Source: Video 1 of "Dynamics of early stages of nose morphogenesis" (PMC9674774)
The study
The author films living chicken embryos by time-lapse microscopy in ordinary white light, with no staining or fluorescence, to follow how the nasal region and neighbouring parts of the head take shape and how the tissue moves.

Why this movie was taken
It is a low-magnification overview of the whole embryo, made to introduce the region of interest and the conditions for observing it. A 2-day embryo (the text cites HH stages 15–17) is filmed without its shell under a binocular microscope at 0.7X, in dorsal view, for 12 hours. No experimental treatment is described. It is a single greyscale panel; brightness is white-light contrast, not a marker. The frame interval is not stated; 188 frames over 12 hours would be roughly 4 min per frame if evenly spaced. There is no printed clock. Scale bar 1 mm. Printed labels with arrows, present in the last frame, name the "chorio-amniotic fold" and the "nasal territory"; the latter lies at the right-hand end.

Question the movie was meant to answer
How do the overall shape and position of the embryo and its surrounding tissue change over this period, and how accessible is the nasal territory to observation?

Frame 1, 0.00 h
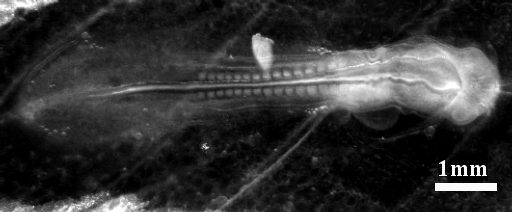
This is a living chick embryo of about two days, seen from its dorsal side, lying on the extraembryonic membranes over the yolk. The head is at the labelled nasal end and the posterior end opposite. At this age the axis is built from head to tail: the neural plate rolls into a tube, presomitic mesoderm beside it is cut into paired somites, and posterior progenitors keep adding tissue. The frame catches this gradient. The brain is thick and broad, about 15 somite pairs flank the trunk neural tube, and behind them lies unsegmented tissue where the midline fades into a diffuse posterior zone, probably the remnant of the primitive streak. More somites may be hidden under the bright anterior tissue, so the count does not fix the stage.

The heart bulges from the embryo's right side, as expected for rightward looping. The paired swellings at the front are probably the optic vesicles, with the future nasal ectoderm nearby. The curved edge across the head may be the chorio-amniotic fold, which normally grows tailward over the embryo to enclose it in the amnion.

The film asks how body, head and membranes move over 12 hours, and whether the nasal territory stays accessible from above. Now the body is nearly straight, and the head has not visibly turned onto its side.

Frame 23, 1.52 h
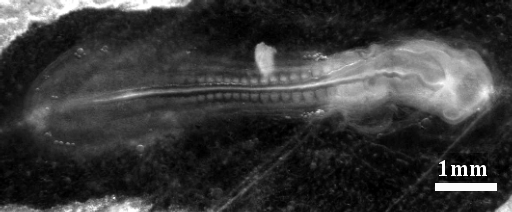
The head is starting to bend and probably to roll, while the trunk stays nearly straight. The brain midline now arches toward the embryo's left at the hindbrain and returns rightward toward the forebrain. The left front swelling merges into a smooth outline while the right one stays distinct, and from about 1 h a shallow hollow appears beside the right hindbrain, probably the right otic pit coming into view. This fits the normal chick turn, in which the head settles onto its left side, though bending alone could explain part of it. The head tip also draws back about 0.1 mm, as bending or early cranial flexure would do. Uneven tissue growth may drive the bend, with the overlying membranes helping the roll.

The presumed amniotic fold is probably already advancing: its crescent edge moves about 0.25 mm tailward, roughly 0.1 mm more than the head tip and right front swelling retreat.

One further boundary sharpens at the rear of the right somite row, consistent with the 90 minutes per somite known at this level in chick (PMC11025740), although improving contrast could bring the same boundary into view. Near the tail, straight creases fade, probably as the overlying vitelline membrane relaxes.

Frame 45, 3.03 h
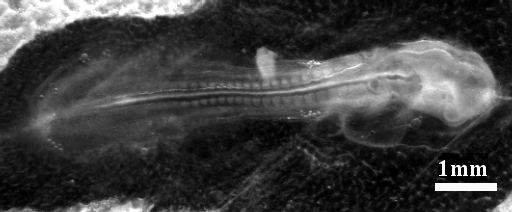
The amniotic head fold is now probably growing tailward over the brain. The head tip holds its position while the crescent edge of bright tissue advances steadily by roughly 0.4 mm, hiding brain midline that was visible before. That separates fold movement from head movement, although forebrain flexure may contribute. In chick, the head also sinks into the thin proamnion beneath it while this ectoderm-mesoderm fold extends over it (PMC3960272), so part of the covering could be the head going down rather than the fold growing.

The head keeps rolling. A ring beside the hindbrain, probably the right otic cup, becomes clearer, while a U-shaped notch at the same level on the left margin, probably the left otic pit seen in profile, grows fainter. Opposite changes on the two sides are what an upward turn of the right side would produce.

The heart region bulges about 0.2 mm farther to the embryo's right, mostly after about 2.5 h, and its thin outline sharpens. Continued looping plus head rotation would do this, but the line could be pericardial wall or membrane, and heartbeat phase may alter its shape.

The somite rows reach about one segment farther tailward on both sides, close to the known pace. Oblique ridges strengthen around the posterior end, probably folds in strained membrane.

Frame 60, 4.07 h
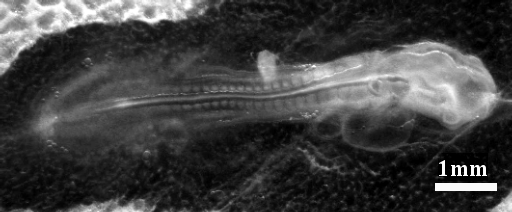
The amniotic head fold keeps growing tailward. Its crescent edge gains another 0.2 mm or so over the hindbrain while the head tip stays in place, closing the gap toward the probable otic cup. The advance is gradual and close to the earlier pace, as expected for sustained tissue growth and spreading rather than a sudden slip of membrane.

Beneath the fold, the brain wall becomes easier to read. A sinuous contour sharpens between the mid-head and the right eye region, probably because flexure and rolling bring the vesicle walls into profile, though focus or a thinner overlying fold could contribute. The ring at the right front, probably the developing eye, becomes more distinct, so the nearby nasal region still seems observable through the covering tissue.

The heart region looks rounder, with a sharper outline, but sparse sampling cannot separate looping from beat phase. The posterior ridges soften again, suggesting changing membrane tension. Behind the segments already visible, one or two boundaries sharpen in the right somite row by about 3.7 h. Together with the earlier gains this makes about three since the start, close to one per 90 minutes, though contrast makes each individual time uncertain.

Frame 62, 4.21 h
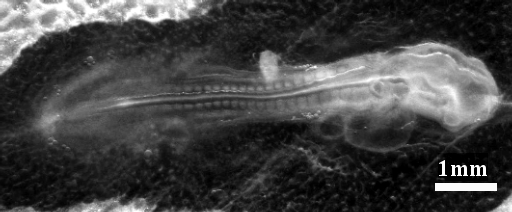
The heart is probably beating, and its outline changes with phase. The rounded sac on the embryo's right narrows by about 0.1 mm, its free edge pulls inward slightly and its dark interior shrinks, then it is almost back to its earlier size within about 8 minutes. Avian embryo hearts beat roughly 0.5 to 1.5 times per second (PMC4173643), so frames minutes apart catch arbitrary moments of filling and emptying; neither rate nor rhythm can be read here. The reversal favours heart wall, or a covering closely coupled to it, over a slack membrane. It also means the rounder heart noted at 4.07 h may have been mostly a filled phase rather than looping.

The fold edge moves a few hundredths of a millimetre closer to the probable otic cup, compatible with its earlier steady growth but near the detection limit. Embryo and surrounding membranes drift together slightly, so that shift is not axis growth. Head rolling and new somites are not resolvable over so short a time.

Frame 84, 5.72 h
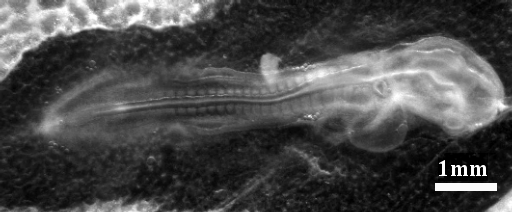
The head's roll is now spreading into the neck and front trunk. The midline of the front trunk shifts toward the embryo's left while the right somites show a broader face, as twisting about the long axis would produce. The head's left edge also swings about 0.1 mm outward as posterior tissue shifts slightly the other way, so some bending accompanies the roll.

The amniotic fold has probably reached the level of the otic cup: bright tissue gradually covers the round structure just in front of it, while the cup itself stays clear. A bright oblique strand also strengthens from there across the heart base, either the fold's right limb or the pharyngeal wall rolling into profile. The heart sac's altered outline still cannot be separated from beat phase.

Somite rows reach slightly farther tailward, perhaps by one pair, consistent with continued segmentation. Beside the tail, the oblique bands sharpen by about 5 h and persist; these could be early tail or lateral body folds rather than just strained membrane.

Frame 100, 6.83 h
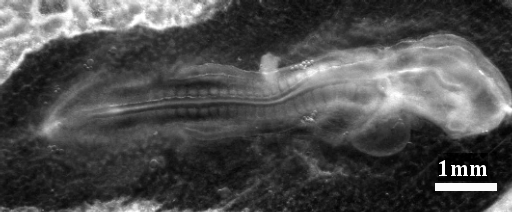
The amniotic head fold has probably now grown over the otic cup. The cup's ring is clear until about 6.3 h, is partly veiled by 6.5 h and is almost lost under bright tissue by 6.8 h, while the hindbrain midline beside it stays traceable. Since the veiling comes from the head side, covering fits better than the cup closing into a vesicle, although further roll or focus could contribute. The probable eye ring also softens, so fine detail near the nasal territory becomes harder to see.

The roll keeps spreading tailward. The neural tube bends more steeply where neck meets trunk, and the right neck somites show a broader face, whereas the trunk behind stays flat. The head tip moves forward about 0.1 mm while trunk and tail end almost hold their places, so growth or changed bending at the head end explains it better than drift.

The heart sac shrinks near 6.5 h and refills by 6.6 h, again fitting beat phase. One more boundary becomes distinct at the rear of the somite rows, at about 6.5 h on the right and 6.9 h on the left, consistent with continued segmentation.

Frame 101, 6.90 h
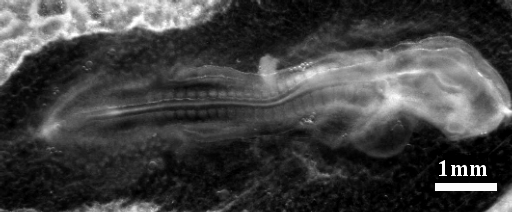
Over these roughly four minutes the embryo shows no resolvable morphogenesis. Head, trunk, tail end, membranes and the nearby yolk all shift by the same 0.03 to 0.04 mm, mostly toward the embryo's right. Because the yolk moves with the embryo, this is a displacement of the whole preparation or the camera, not drift of the embryo on its yolk, growth or rolling. Within the head, the probable eye ring, the sinuous brain wall and the fold edges keep nearly the same positions relative to one another, so the turn and flexure are too slow to register here. The otic cup remains veiled but faintly traceable, which fits the amniotic fold lying over it; whether that cover lasts cannot be told from one interval.

Only the heart sac alters relative to its neighbours: its interior darkens and its free rim becomes less distinct, probably because it was caught at another beat phase, although slight defocus could soften the rim too. The sideways shift cannot account for the forward movement of the head tip at 6.83 h, which was measured against the trunk.

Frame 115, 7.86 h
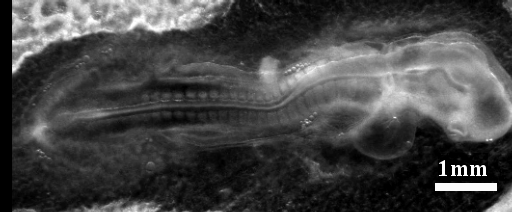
The eye is beginning to fold inward. Until about 7.2 h the right eye is a simple ring; by 7.5 h its outer wall thickens, and by 7.9 h a second arc lies just inside the surface. That is what an invaginating lens placode and the retinal wall beneath it should look like, though roll also turns the eye into better view. The nasal end therefore still seems visible, but it touches the field's edge.

The otic cup's outline returns as a narrow upright oval from about 7.2 to 7.9 h, in line with a faint crease crossing the hindbrain, probably as the amniotic fold's thick rim starts to clear it. The neck bends more steeply and its right somites show a broader face, as the roll continues.

The axis is probably lengthening tailward. The tail end and the open-looking rear of the neural tube move about 0.15 mm tailward past the trunk somites, while the nearby yolk hardly moves, so whole-preparation drift cannot explain it. Posterior progenitors adding tissue would do this, although stretching could contribute. About one further pair of boundaries sharpens behind the somite rows.

The oblique band left of the tail broadens. From about 7.5 h, a thin arc sharpens outside it and wraps toward the tail, either an early body fold or a crease in the vitelline membrane.

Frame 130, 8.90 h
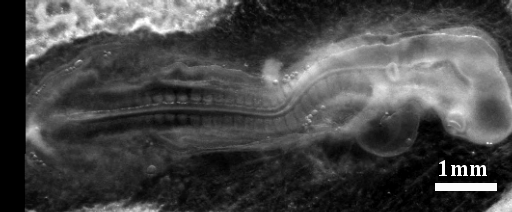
The head roll is bringing the embryo's right side upward while the eye cups. The bright inner arc of the right eye moves inward and curves more strongly within the outer ring, and the whole eye shifts about 0.1 to 0.2 mm inward from the head's edge. This fits the lens placode and retinal wall folding in together as optic cup and lens, with roll adding to the change in view; the nearby nasal territory should be turning toward the viewer too. The neck bends more steeply, arching toward the embryo's left while the trunk shifts right.

The otic ring, which began to reappear earlier, is now complete and sharp. The bright rim of the amniotic fold lies on its tailward side, about 0.2 to 0.3 mm behind it, so the thick edge has probably passed over the cup and left thinner amnion, though roll or focus could add to the clearing.

The tail end moves about 0.1 mm farther back relative to trunk and yolk, supporting continued elongation. The arc beside it extends headward. Bubbles along it move tailward with the tail, favouring membrane strain without excluding a body fold. The heart sac shrinks and refills repeatedly, as beating predicts. No further somite pair is clearly resolved in this hour.

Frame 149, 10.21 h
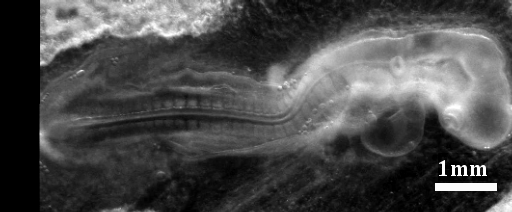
The amniotic head fold is now probably growing over the neck. A crescent edge of bright tissue crosses the right neck somites and advances tailward by about 0.4 mm, gradually and clearest after about 9.3 h, veiling segments that were distinct before. The somites behind it move the other way, so body drift cannot explain the advance, though roll may contribute. The otic ring stays visible ahead of the edge, supporting the idea that the thick rim passed over it and left thinner amnion.

The head keeps flexing and rolling: the probable eye and otic cup come about 0.1 mm closer along the axis, and the neck arches farther to the embryo's left. The eye's nested rings stay readable, so the nearby nasal territory still seems observable.

Trunk somites, tail end and nearby yolk all move roughly 0.1 to 0.15 mm closer to the head. Bending of head and neck would draw the two ends together in this way, so the tail is not retreating along its own axis, and tailward elongation is not visible beyond this shared motion. One more somite boundary becomes distinct on each side between about 9.4 and 10.3 h. Beside the tail, the oblique band loses its blunt end and bubbles shift toward the midline, favouring changing membrane strain. The heart sac again shrinks and refills.

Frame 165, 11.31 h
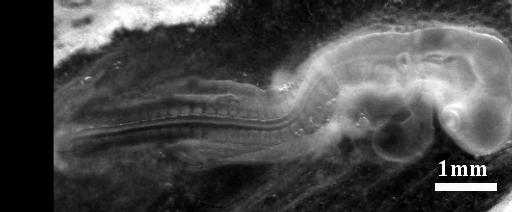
Cranial flexure and rolling are bringing the face closer to the heart. The probable otic cup moves another 0.1 mm or so toward the eye, while the front of the head dips slightly toward the embryo's right. The heart sac sits about 0.15 mm farther headward across varied beat phases, narrowing its gap to the eye, so this is displacement rather than filling. Inside the eye, the inner arc has rounded into a small ring, probably the lens closing into a vesicle within the optic cup, though the turn of the head also gives a more face-on view. The nearby nasal territory probably remains observable.

The amniotic fold advances about 0.2 mm farther over the neck, as the neck surface beneath shifts slightly headward.

Trunk somites, unsegmented tissue behind them and the membrane beside the tail move headward together by about 0.1 mm, so the axis is carried along by the bending front of the body rather than shortening at the tail. The yolk edge moves the same way and farther, which points to shifting or pulling of the surrounding membranes. Because the tail tip meets the recording's edge, continued growth cannot be excluded. No further somite pair is clearly resolved.

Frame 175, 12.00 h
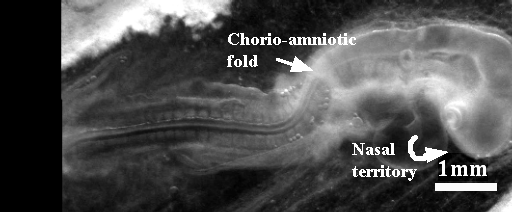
The amniotic fold keeps growing tailward over the neck. The printed label now names this bright edge as the chorio-amniotic fold. It gains about 0.1 to 0.15 mm, steadily, veiling more right neck somites while the trunk behind barely shifts, and surface bubbles gather ahead of it, probably pushed along by the rim.

The heart sac narrows, fills, narrows and fills again by about 0.2 mm, as beating caught at scattered phases predicts. A short oblique ridge persists through these changes, probably the inner curvature of the cardiac loop between its limbs. When filled, the sac closes most of the gap to the face.

Flexure is not resolvable now: eye and otic cup keep their spacing. The labelled nasal territory lies on the face between the eye and the tip of the forebrain, beside the heart. Head rolling has brought it into profile, so it remains observable, probably through thin amnion. The recording's edge cuts off the tail, making elongation unmeasurable.

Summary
The embryo builds its trunk while the head turns onto its side and the amnion grows over it. At 0 h the axis is nearly straight, with about 15 visible somite pairs and a head seen from its back. Bending begins by about 1.5 h. As the left otic pit fades at the margin and the right one comes into view by 3 h, the head is rolling right side up. The roll spreads into the neck by 5.7 h, and by 8.9 h the right eye and otic cup face the viewer. Between about 7.2 and 8.9 h the eye changes from a simple ring to nested arcs, probably lens and optic cup folding in; the inner arc is a small round ring by 11.3 h. Flexure brings the face toward the heart, clearest until 11.3 h.

A bright rim advances from the forebrain over the hindbrain and then the neck. The final label confirms only its 12 h position as the chorio-amniotic fold; that the early head crescent was the same rim is my inference. The probable otic cup was veiled around 6.8 h and reappeared between about 7.2 and 8.2 h, consistent with a thick rim passing and leaving thin amnion. The heart's repeated narrowing and filling fits beating. About six or seven new somite boundaries sharpen on each side by about 10.3 h, close to the 90 minutes per somite known in chick (PMC11025740). The tail end moves back about 0.15 mm between 6.9 and 7.9 h and somewhat more by 8.9 h. Afterwards trunk and tail move headward together, so no tail retreat is shown.

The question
The movie answers this partly. The change in overall shape is clear: comparing 0, 6.83, 8.90 and 12.00 h, a straight embryo with its head seen from the back becomes one with its head in profile and a steep neck bend. Change in absolute position cannot be read, because the image shifts or is recentred (a steadily growing blank margin from about 7.2 h) and the tail becomes cropped; only movements of parts against one another are reliable. Early on, the nasal territory cannot be identified. By 8.90 h the head's roll presents the eye region, and at 12.00 h the labelled territory lies at the facial edge between the eye and the forebrain tip. It is therefore accessible, probably through amnion, but beside a beating heart and too small here for nasal shape to be resolved.

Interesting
1. The bend concentrates where neck meets trunk, while the trunk behind stays flat. The fold or vitelline membrane may help twist the axis, or the roll may simply end there. The bend is already steep by 6.8 h, when the fold's rim is still at the otic cup, so a rim pressing directly on that place is unlikely to have started it. The localisation is clear; the cause is a guess. Cutting the fold or removing the vitelline membrane locally, then tracking the neural tube, would test it.

2. The tail end, the rear of the neural tube and the bubbles beside them move tailward together from about 6.9 h, while the yolk stays put and the nearby ridges reshape. Progenitors may be adding tissue, or strained membrane may be letting the tail slide back. Confidence in the movement is good and in the cause low. Separate marks on the embryo and vitelline membrane, in an uncropped field, would distinguish these.

3. The starting embryo looks younger than the cited HH15–17. About 15 somites, and a fold over the forebrain that reaches the hindbrain within a few hours, match HH12 going on to HH13 (PMC3960272). With six or seven more pairs, the film would end near HH14–15, so it captures the turn leading up to those stages. Confidence is moderate, because front somites may be hidden. Somite counts in fixed siblings, with a somite marker, would settle it.

